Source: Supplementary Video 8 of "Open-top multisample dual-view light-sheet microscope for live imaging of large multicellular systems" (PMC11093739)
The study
The authors built a light-sheet microscope with two opposing illumination objectives and two opposing detection objectives, with samples held in open-top chambers that take several specimens at once. They try it on a range of living samples, including organoids, gastruloids and Hydra.

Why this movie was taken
It is the long-duration example among the showcase recordings. It films human patient-derived colon cancer organoids expressing H2B-mNeon, a fluorescent histone that labels nuclei, shown in magenta. No drug or other perturbation is mentioned for this movie. Each frame is a maximum intensity projection of a 3D stack, so depth is flattened. The frame appears to hold three fields side by side; the caption does not describe the layout. The printed clock runs from 0 to 280 h, and about 281 distinct frames suggest roughly one per hour. Scale bar 50 µm.

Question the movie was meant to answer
What happens to the organoids and their labelled nuclei during continuous imaging over many days, in size, shape, brightness and position?

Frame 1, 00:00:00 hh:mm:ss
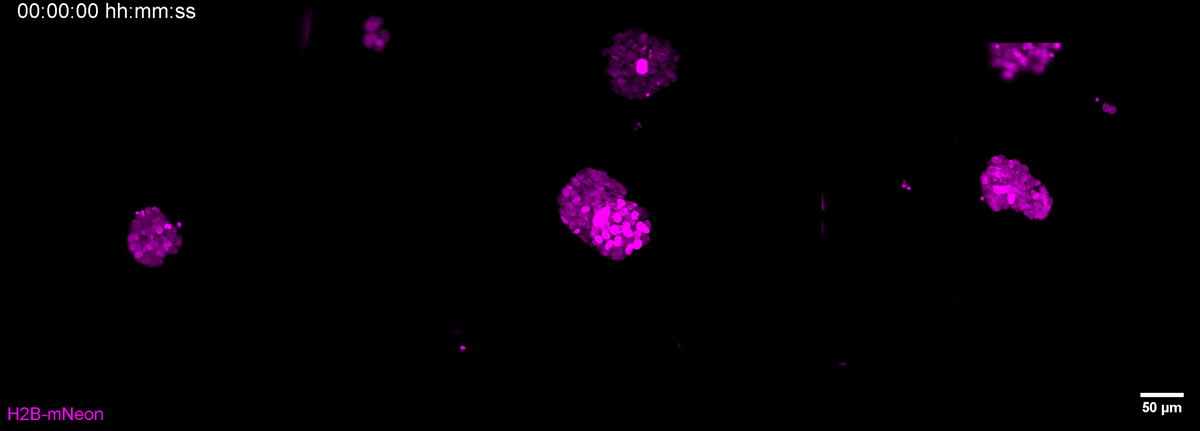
Each organoid is a ball of patient-derived colon cancer cells, probably held in a gel matrix. In colon cancer organoids generally, tumour stem-like cells keep dividing, epithelial adhesion holds the progeny together, and the cells often polarise around a fluid-filled lumen that collects shed and dying cells. H2B-mNeon is built into nucleosomes, so it shows where chromatin is: condensed at mitosis, fragmented at death. It does not show membranes or lumens directly. With no perturbation mentioned, the recording tests whether growth, division and death carry on over more than eleven days of repeated illumination.

At the start the organoids are small and compact, roughly 60 to 110 µm across, with closely packed nuclei and no evident large cavity, although projection could hide a small one. A few tiny clusters hold only a handful of nuclei. The central organoid has two lobes, one dim and one with many far brighter nuclei, and a neighbour carries a single intense nucleus among dim ones. Such differences probably reflect clonal variation in reporter expression, though condensed mitotic or dying chromatin could explain isolated cases. The lobes may be two organoids of different origin touching or fusing, or simply overlapping in depth. If they are joined, the bright nuclei offer a natural lineage mark for following mixing.

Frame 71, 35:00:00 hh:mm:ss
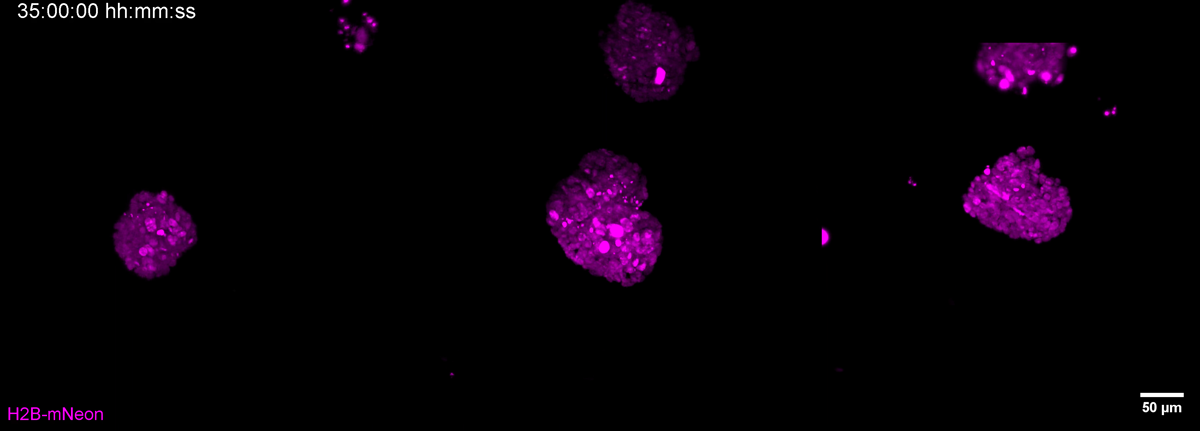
The larger organoids are growing, and the isolated one shows division directly: at 31–32 h a ring of condensed chromatin beside its surface becomes two separating bodies within an hour, and another cell carries a pair of parallel chromatin bars, as in anaphase. This organoid widens from about 65 to 100 µm and its packed nuclei show no obvious cavity, so added cells explain growth better than lumen swelling. The bean-shaped organoid in the third field throws out irregular cell protrusions by 6 h, then fills in to a broad, compact mass about 130 µm across, probably by proliferation plus adhesion-driven compaction.

The smallest groups fare worse. One handful of nuclei gathers small bright bodies from about 6 h, though a larger nucleus still lies among them at 35 h. A nuclear pair intact at 29 h has condensed into small intense bodies by 32 h; apoptosis is likely.

In the two-lobed organoid, a mass of bright chromatin about 20 by 30 µm turns ragged at 14 h and shrinks to a round body by 24 h, and the other bright nuclei become fewer and dimmer. All organoids dim by roughly 15–25% in the first 18 h, so bleaching or illumination contributes, but the brightest area roughly halves, so dilution by division, silencing or death is likely too. The neighbour's intense nucleus persists for 35 h, ruling out ordinary mitosis; it is probably a non-dividing high expresser or retained dead chromatin.

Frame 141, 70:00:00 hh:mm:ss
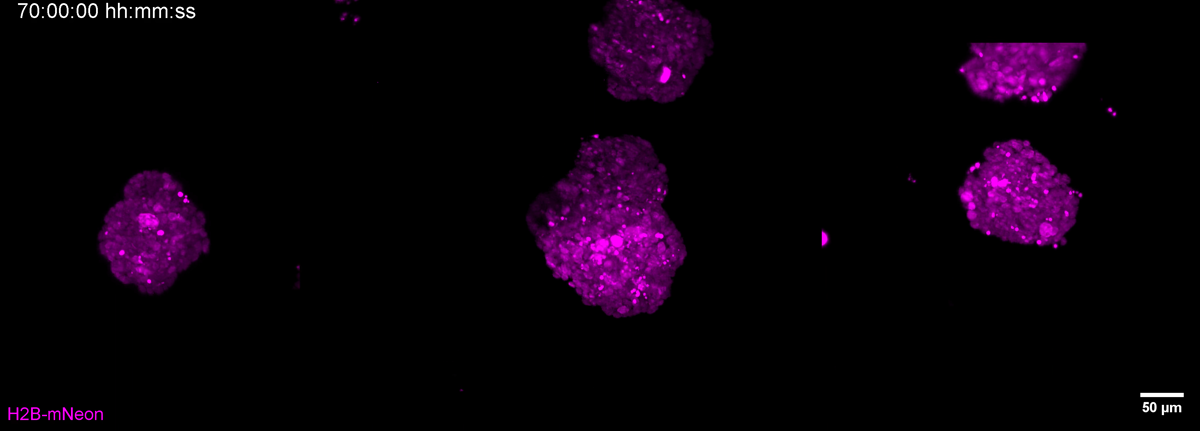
Cell gain still outpaces loss, but at different rates. The isolated organoid widens steadily from about 95 to 128 µm and buds a rounded lobe late on, while the two-lobed one goes from about 133 to 183 µm. The compact organoid in the third field gains only about 15 µm. Nuclei stay packed without an evident cavity, so proliferation remains the likeliest driver; at the dim lobe's edge a ring of condensed chromatin at 59.5 h gives way to two curved plates at 60 h, a division caught near anaphase.

The compact organoid keeps a smooth, rounded outline, but the two-lobed one becomes more lobulated: its dim part splits into two knobs with a cleft between them that is sharpest around 48–56 h and still present at 70 h. Local growth there probably outpaces adhesion-driven rounding. The dim and bright territories stay largely distinct, so any mixing is limited: daughters probably remain near their parents.

Death continues alongside growth. One of two large bright bodies in the bright lobe breaks into smaller pieces by 64 h, suggesting dead chromatin, while the other persists, so mitosis is unlikely. At the dim lobe's tip bright bodies form at about 60 h and lie outside its surface within the next hour or two, probably shed apoptotic cells. The earlier scattered cluster dwindles to a few dots at the edge of the field, with no regrowth seen.

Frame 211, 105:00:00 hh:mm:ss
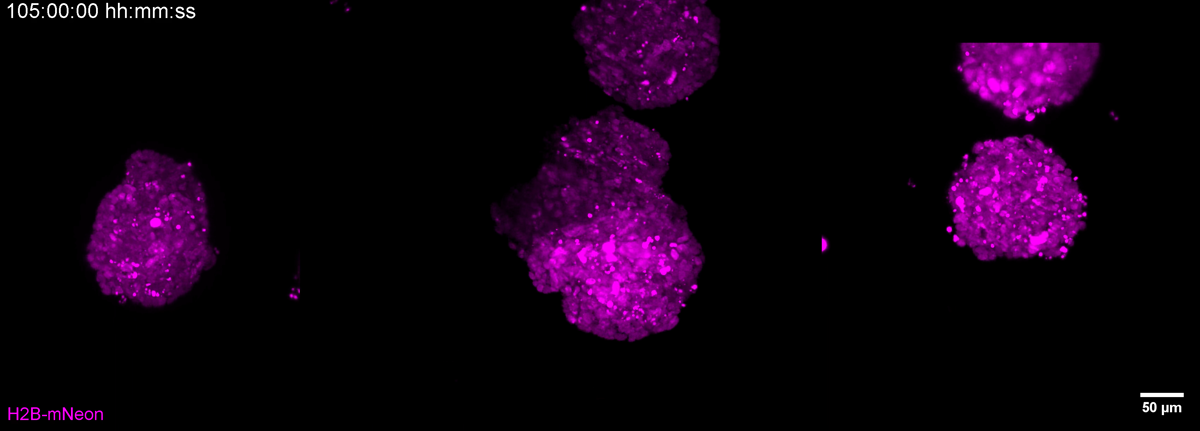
All the organoids swell together early in this interval: between 77.5 and 79 h their projected areas jump by about 13–16% in all three fields at once while H2B-mNeon dims by roughly a tenth. That is far faster than their growth before or after, and spreading the same reporter over more area fits water uptake. A shared change in the medium, such as exchange or dilution, is my guess; nothing here reports it.

Around this step they keep gaining cells, and growth brings neighbours together. The two-lobed organoid widens from about 183 to 243 µm, its edge pushes toward the organoid beside it, and the roughly 40 µm gap almost closes in projection; fusion is not shown. It becomes more lobulated: its dim side extends outward and a new notch marks off part of the bright lobe. The two territories remain distinct. The compact organoid reaches about 160 µm, and the isolated one lengthens, its bud broadening into the main mass.

The bright lobe looks brighter from 70.5 h, but signal steps up in all three fields within one half-hour and more strongly toward their lower side, so illumination changed rather than reporter synthesis. Death continues inside: fragments cluster in the bright lobe around 81 h. The neighbour's intense body and the isolated organoid's bright central body both shrink late, favouring clearance of retained dead chromatin over long-lived high expressers.

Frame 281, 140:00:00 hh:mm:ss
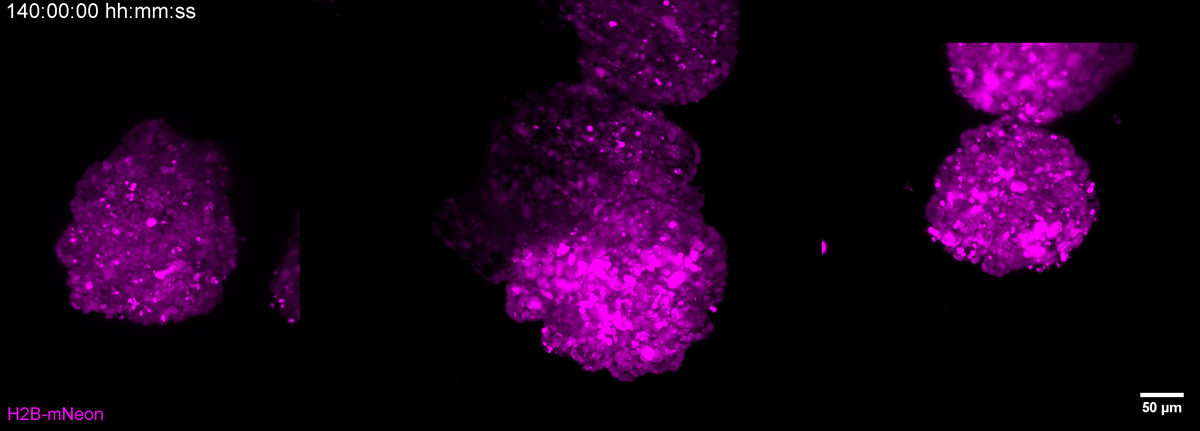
Proliferation still outpaces death, and the organoids now grow into one another's space. The isolated one widens from about 150 to 210 µm as its bud disappears into the main mass, the two-lobed one from about 243 to 340 µm, and the compact one from about 160 to 197 µm. The compact organoid meets its neighbour at a narrow junction, while the two-lobed organoid and its neighbour keep a crease between them, so contact is likely but fusion unproven. Another organoid grows into the isolated one's field from outside.

The bright lobe's surface breaks into small knobs by 134–140 h, probably where local proliferation exceeds what adhesion can smooth. The dim lobe expands too, but its interior turns patchy and dark. Low expression, cell loss or cavities could explain this, though scattering through thicker tissue may hide nuclei. The territories remain distinct. One large bright body in the bright lobe persists from about 122 h, too long for ordinary mitosis; it is probably retained dead chromatin or clustered high expressers.

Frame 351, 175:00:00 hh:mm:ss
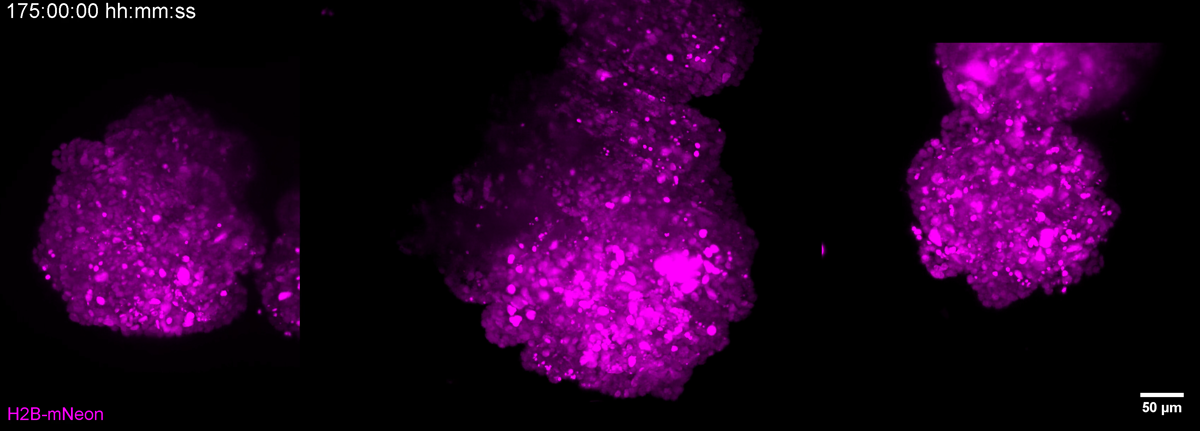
Proliferation still drives expansion, but growth is now by surface budding more than smooth rounding. The compact organoid widens from about 197 to 243 µm while dim-nucleated knobs separated by clefts spread around its edge. Late on, some knobs show nuclei ringing dark centres, as does a bud on the dim lobe by 163 h. These may be gland-like buds with small lumens, but H2B-mNeon cannot confirm a cavity. The compact organoid's narrow contact with its neighbour broadens severalfold, suggesting flattening or early fusion, though projection overlap could contribute.

The isolated organoid reaches about 265 µm, grows shoulders and meets the intruding organoid. In the bright lobe, the dense territory loosens into discrete bright bodies among dimmer nuclei, blurring its boundary; dilution, silencing or some mixing could explain this. A large intense mass gathers there from about 148 h and keeps enlarging to 175 h, probably accumulated dead chromatin, though clustered high expressers remain possible. Bright bodies also multiply toward the isolated organoid's base, gradually from about 160 h, while the compact organoid's stay nearly constant. Local death or local high expression would fit, but part of the late rise follows a brightening at 173 h that favours the lower side of every field.

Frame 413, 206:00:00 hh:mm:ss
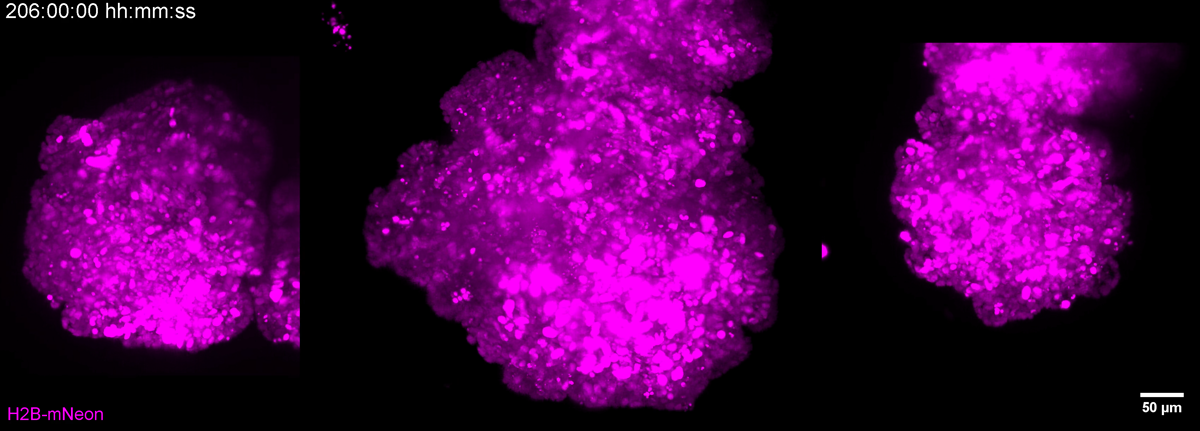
Proliferation still outpaces death: the isolated organoid widens from about 265 to 280 µm, the compact one from 243 to 278 µm, and the two-lobed one from about 425 µm at 180 h to 480 µm. Between 176 and 180 h the dim lobe emerges as a knobbed mass densely packed with nuclei, its visible edge advancing outward frame by frame while the other two fields hardly change. Growth cannot fill it within four hours, so illumination, imaging depth or coverage of this field must have changed. This argues against cell loss or cavities there, and weakens the case for a lumen in its ringed bud.

Large round bright bodies then gather inside the dim lobe, forming a dense clump by 206 h. A similar cluster builds in the isolated organoid's shoulder from about 185 h. These are probably dead cells collecting in internal spaces, though high-expressing clones could look similar. The bright lobe's intense mass loses its separate outline as its surroundings brighten, through more stacked nuclei, reporter synthesis, accumulating dead chromatin or changing illumination. Creases between the two-lobed organoid and its neighbour persist, so fusion remains unproven.

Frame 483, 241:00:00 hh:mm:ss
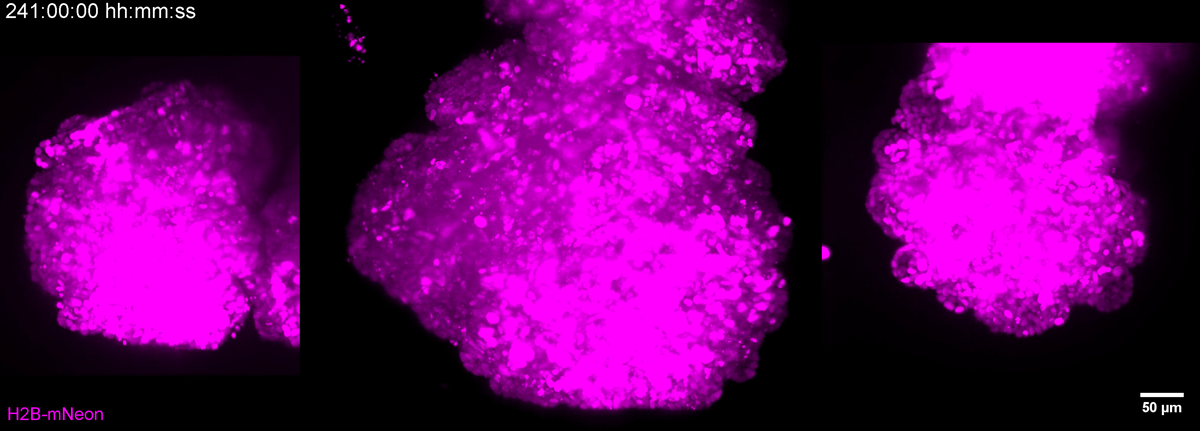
Growth now differs between organoids. The compact one widens from about 278 to 325 µm and the two-lobed one from about 480 to 515 µm, so cell gain there probably still exceeds loss. The isolated one stops expanding and even loses about 5% of its projected area between 221 and 241 h, while H2B-mNeon saturation spreads upward from its flattened base. Loss of water, cell loss or tighter compaction could shrink it; denser packing, more reporter per nucleus and retained dead chromatin could brighten it, and saturation prevents counting nuclei. Its base is pressed flat some way inside the imaged area, as is that of the two-lobed organoid, so both probably rest against a solid surface.

In the two-lobed organoid, the clump of bright bodies spreads into an almost continuous bright territory, yet the dim flank beside it brightens by about the same fraction, a quarter to a third. The difference between them is therefore inherited rather than newly made, and part of the overall rise is a brightness step at 213 h shared by all fields.

The compact organoid keeps budding: by 241 h one bud has nuclei ringing a darker centre with bright bodies inside, consistent with a small lumen holding shed cells. Many other bright bodies there are smooth, oval and nucleus-sized, so I probably overemphasised dead chromatin earlier; some are likely intact high expressers.

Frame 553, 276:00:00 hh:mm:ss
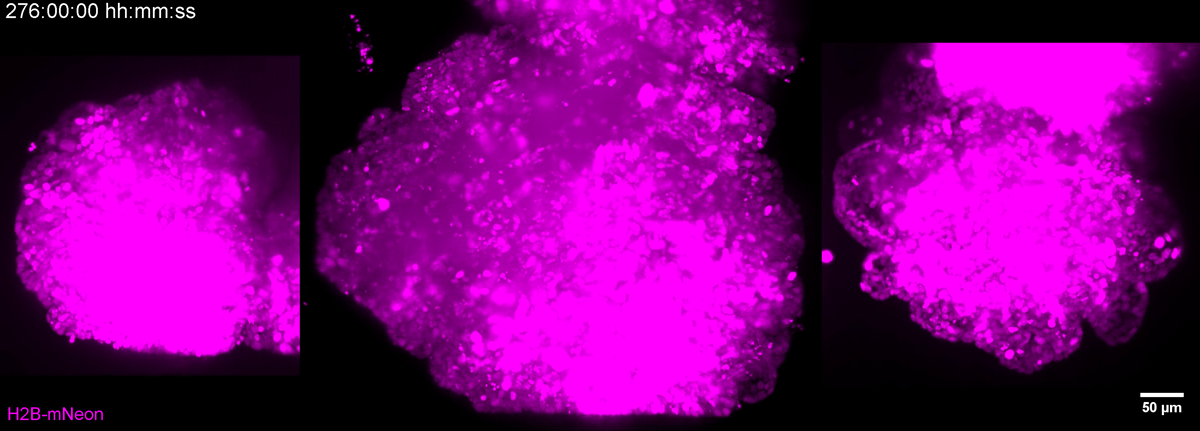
All three fields swell together as this interval opens: between 241 and 242.5 h projected areas jump by about 5–8%, and the isolated organoid regains the area it had lost. As at 78 h, water uptake after a shared change in the medium is the likeliest guess.

Buds on the compact organoid then appear to open into hollow, thin-walled cysts. Its largest flank bud bulges outward from about 252 h; by 264–276 h, nuclei line a curved rim around a darker interior, and a bud on the opposite flank develops a similar rim. This strengthens the case for lumens, although low expressers inside could also look dark. Within the flank bud a nucleus breaks into a cluster of bright fragments between 262.5 and 263 h, probably an apoptotic cell. After the step the organoid widens from about 345 to 410 µm, still faster than before 241 h, so lumen filling probably adds to proliferation. In other intestinal organoids, CFTR-dependent fluid secretion enlarges the lumen (PMC10937908); that is a guess here. The small ringed bud barely enlarges, so buds behave individually.

The two-lobed organoid widens from about 515 to 565 µm, roughly half of it in the initial step, and one crease with its neighbour becomes shallower, suggesting closer apposition or fusion. Its dim flank and contact zone turn hazier, through scattering or lower nuclear signal; cell death cannot be inferred there. The isolated organoid's edge advances only slightly while saturation spreads.

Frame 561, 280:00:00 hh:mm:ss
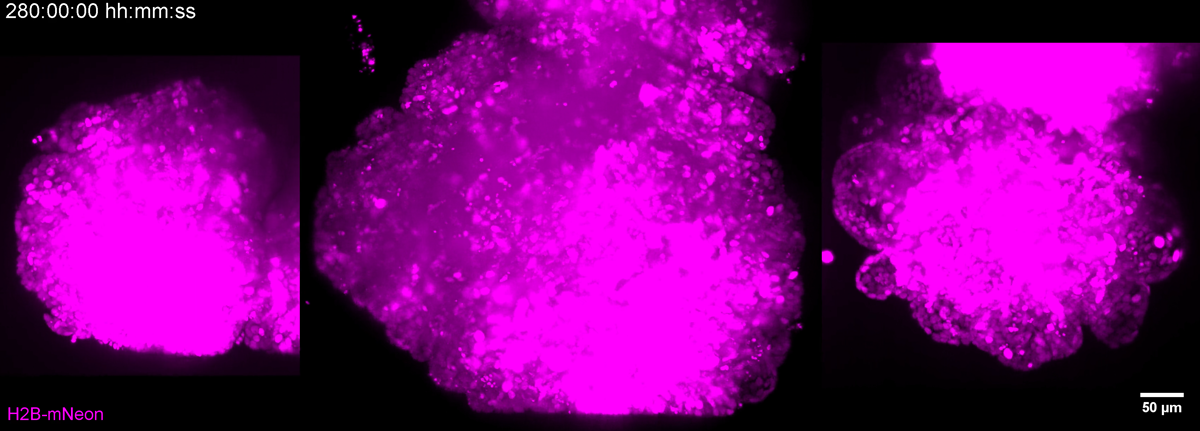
Growth is modest over these last four hours, but the tissue keeps reshaping. On the compact organoid, the small ringed bud turns from an irregular knob into a rounder body about 50 µm across, with a more complete rim of nuclei and a sharper neck. Epithelial tension or slight swelling could explain this; four hours is too short to infer much proliferation. My previous note called this bud nearly static, but its shape is changing. Nuclei also lie across its centre in projection, so its lumen stays unproven. The largest flank bud keeps its curved rim without clearly inflating, while an elongated neighbour on the opposite side becomes shorter and rounder, through rotation, contraction or fluid loss.

The isolated organoid develops a notch beside a surface knob from about 278 h, probably by local folding or budding, so its surface remains mobile. The two-lobed organoid barely widens and keeps its bright and dim regions. Epithelial remodelling thus continues at 280 h, though saturation and haze hide the state of the interiors.

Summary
These colon cancer organoids behave as self-renewing epithelial masses: cell gain outpaces loss, adhesion keeps progeny together, and surface folding reshapes the mass. Divisions are occasionally visible, as condensed rings and paired plates of H2B-mNeon chromatin at 31–32 h and near 60 h; lumens can be read only indirectly. At 0 h the organoids were compact. By 70 h the larger ones had expanded, the compact one smooth but the two-lobed one more lobulated, while the smallest clusters had condensed or broken into bright fragments, probably by apoptosis. Between 77.5 and 79 h every organoid swelled at once. By 105–140 h neighbours grew into one another's space, and by 175 h budding dominated in the compact organoid. At 176–180 h a change in imaging uncovered the dim lobe. From 185 to 241 h bright bodies multiplied, probably a mixture of dead chromatin and intact high expressers. A second, smaller shared swelling came at 241–242.5 h, and from 252 h some buds on the compact organoid opened into probable cysts. Remodelling continued at 280 h. Fusion between neighbours was never demonstrated.

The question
The movie answers partly. Size and shape are clear: between 0 and 280 h the isolated organoid widened from about 60 to 280 µm, the two-lobed one from 110 to 565 µm and the compact one from 85 to 400 µm, changing from compact balls to budded masses (0, 70, 175 and 280 h). The isolated organoid's growth stalled from about 220 h; its base is flattened some 20–30 µm inside the imaged area, so a solid barrier is more likely than cropping, and growth in depth is unseen. Organoids largely kept their places and expanded outward. Brightness cannot be read as biology over the whole movie: after an early dimming, signal stepped up in all fields at 70, 112, 173, 213 and 241 h, usually more toward the lower side, and saturation is widespread by 241 h. Bleaching is therefore neither shown nor excluded. Half-hourly projections catch some divisions and deaths at the surface but cannot follow every nucleus.

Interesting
First, the two-lobed organoid keeps dim and bright regions on the same sides from 0 to 280 h, although their boundary blurs. This could mean limited mixing between clones; confidence is moderate, since expression may switch and later illumination favoured the bright side. Two-colour lineage marking and single-nucleus tracking would test it.

Second, all organoids swelled together twice, by about 13–16% in area at 77.5–79 h and 5–8% at 241–242.5 h, and the isolated one had been shrinking before the second. Slow concentration of the medium followed by exchange or dilution would explain this. Confidence is high for the swelling, low for the cause. Logged medium changes, osmolarity readings and a deliberate osmotic step would test it.

Third, neighbouring buds on one organoid diverge after 241 h: the largest flank bud develops a curved nuclear rim, while a small one rounds up without much enlargement. They may differ in polarity or fluid secretion. Confidence is moderate for cysts, low for mechanism. Actin and ZO-1 labelling, luminal dye, and forskolin or CFTR inhibition would test it.

